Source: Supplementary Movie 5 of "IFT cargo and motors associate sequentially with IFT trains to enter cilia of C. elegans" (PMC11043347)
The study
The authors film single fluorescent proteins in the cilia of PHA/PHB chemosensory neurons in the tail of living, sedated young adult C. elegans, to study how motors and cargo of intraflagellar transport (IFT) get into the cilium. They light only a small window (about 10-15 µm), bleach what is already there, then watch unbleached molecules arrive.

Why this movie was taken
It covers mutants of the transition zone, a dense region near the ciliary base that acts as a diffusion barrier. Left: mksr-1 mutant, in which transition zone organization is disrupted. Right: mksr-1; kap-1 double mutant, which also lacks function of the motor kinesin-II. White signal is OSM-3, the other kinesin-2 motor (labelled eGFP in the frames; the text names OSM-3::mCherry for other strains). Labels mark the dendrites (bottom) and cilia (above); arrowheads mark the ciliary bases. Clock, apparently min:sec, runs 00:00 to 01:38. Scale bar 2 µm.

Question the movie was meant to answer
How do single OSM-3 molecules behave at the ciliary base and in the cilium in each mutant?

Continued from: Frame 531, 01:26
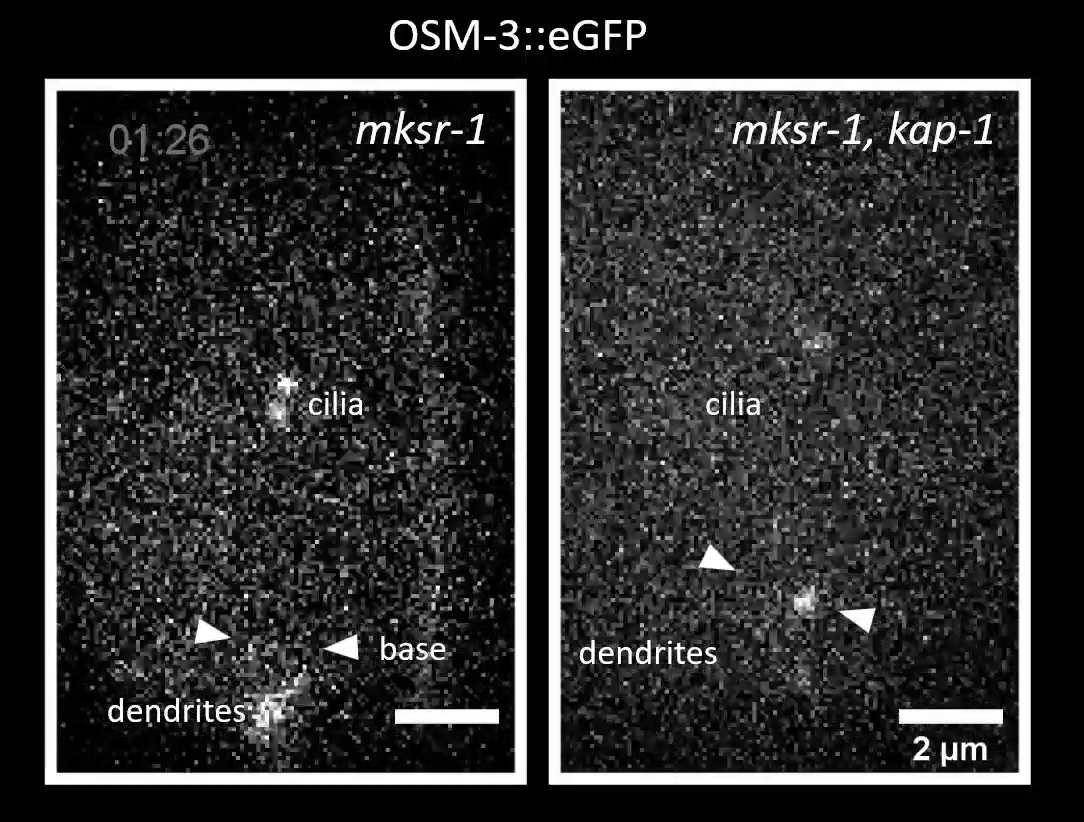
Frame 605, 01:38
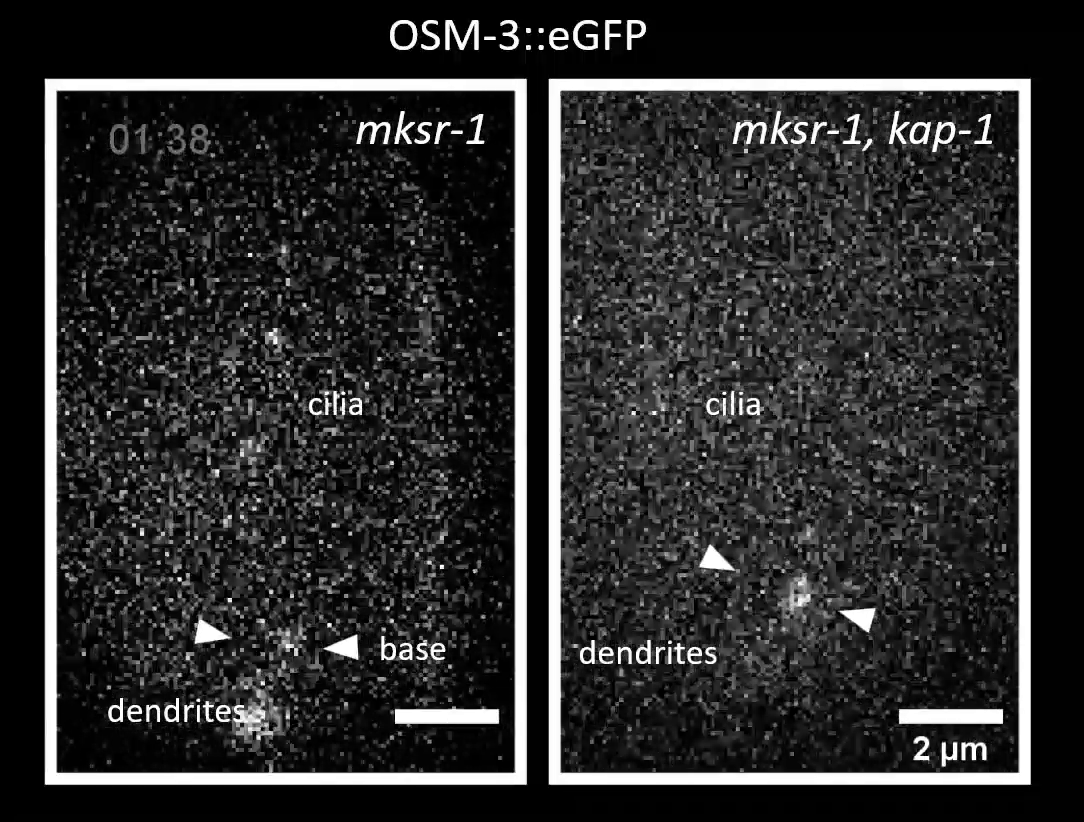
OSM-3 keeps feeding into both mksr-1 cilia until the movie ends. One of the paired motors continues to about 8.2 µm at 01:30 and 8.9 µm at 01:31, then moves back about 0.7 µm, as if it reaches the tip and turns or drifts; the other is lost. New entrants follow. One motor goes from the base at 01:30 to about 1.6 µm at 01:32 and 4.7 µm at 01:35, speeding from 0.6 to about 1.2 µm/s, then slows to 0.4 µm/s and ends near 5.9 µm. In the other cilium, a motor goes from about 1.5 to 5.2 µm between 01:34 and 01:37, near 1.2 µm/s, fitting OSM-3-driven transport after handover. The dendritic supply alternates between base and dendrite, so it stays mobile.

In the double mutant, one motor runs to about 8 µm by 01:28, near 1.5 µm/s, and the base signal is gone. A large burst fills the bases and dendrite ends by 01:32, with blurred signal 1-3 µm up the cilium, then disperses, so most was probably undocked. From it one motor creeps from about 0.3 to 0.75 µm past one base by 01:35, then speeds up and probably continues to 4.3 µm by 01:37, near 1.6 µm/s. Another spot holds about 1.4 µm past the base from 01:34, so motors can also pause just inside the cilium.

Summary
OSM-3 reaches each ciliary base from the dendrite, where it must either join an IFT train or diffuse past the transition zone. In other work, kinesin-II carries trains across this zone and gradually hands over to OSM-3 [PMC5331336]. In both mutants here, the dendritic supply came in bursts that reshaped within seconds, so most of those motors were probably undocked. What differed was entry. In mksr-1, roughly twenty motors glided into the two cilia, usually without a long wait. They moved at about 0.3-0.6 µm/s in the first micrometre, and several then rose to 1.0-1.25 µm/s by 2.5-4.5 µm (00:44-00:49, 01:09-01:12, 01:18-01:26, 01:30-01:35). Others stayed near 0.6-0.8 µm/s, and some slowed again near the tip. In the double mutant, compact OSM-3 stayed or barely crept at a base for about 4-11 s (00:01-00:07, 00:26-00:36, 00:50-00:59, 01:03-01:10). Roughly nine motors then entered, often switching abruptly to 1.3-1.7 µm/s and running several micrometres (00:02-00:06, 00:09-00:13, 00:56-01:01, 01:18-01:22, 01:34-01:37).

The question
The movie answers partly. In mksr-1, OSM-3 usually passes the base in slow, steady motion and speeds up along the cilium, as expected if it rides trains led by kinesin-II. In the double mutant, OSM-3 docks longer, creeps through the first micrometre, then runs fast. Docking, entry and transport therefore do not require kinesin-II, but departure from the base seems delayed without it. In the study's movie of kap-1 alone, OSM-3 likewise holds at the base for seconds and then runs at 1 µm/s or more, so the waiting need not come from the disrupted gate. A slow start alone does not prove that kinesin-II is driving, because it also occurs without it. In wild type the transition zone is about 1 µm long [PMC3555792] and slows trains [PMC5331336]. With one field per genotype, overlapping motors at the base, unknown display scaling and losses of signal, neither gate leakiness nor entry rates can be compared reliably.

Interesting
First, a blurred OSM-3 patch appears about 3.4 µm up an mksr-1 cilium at 00:34, about 0.3 s after the base was occupied, then blurred signal lies nearer the base and vanishes. Unbound motors may cross the disrupted gate; confidence is low to moderate. Faster imaging with displacement analysis in wild type and mutants would test this.

Second, OSM-3 that reaches an mksr-1 tip can come back: one motor retreats about 1.6 µm at roughly 0.6 µm/s after 00:33, and another about 0.7 µm at 01:31-01:32. This is slower than the roughly 1.7 µm/s known for retrograde trains [PMC5331336], so it could be wandering or a hindered return by dynein; confidence is moderate for the reversal, low for its cause. Two-colour imaging with dynein would separate these.

Third, double-mutant motors creep at 0.1-0.4 µm/s near the base before an abrupt release. They may wait on assembling trains that OSM-3 alone pulls poorly through the transition zone, or for enough OSM-3 motors to gather; confidence is high for the pattern, low for the cause. Co-imaging an IFT protein and the transition zone, and comparing dwell times with kap-1 alone after bleaching correction, would test it.

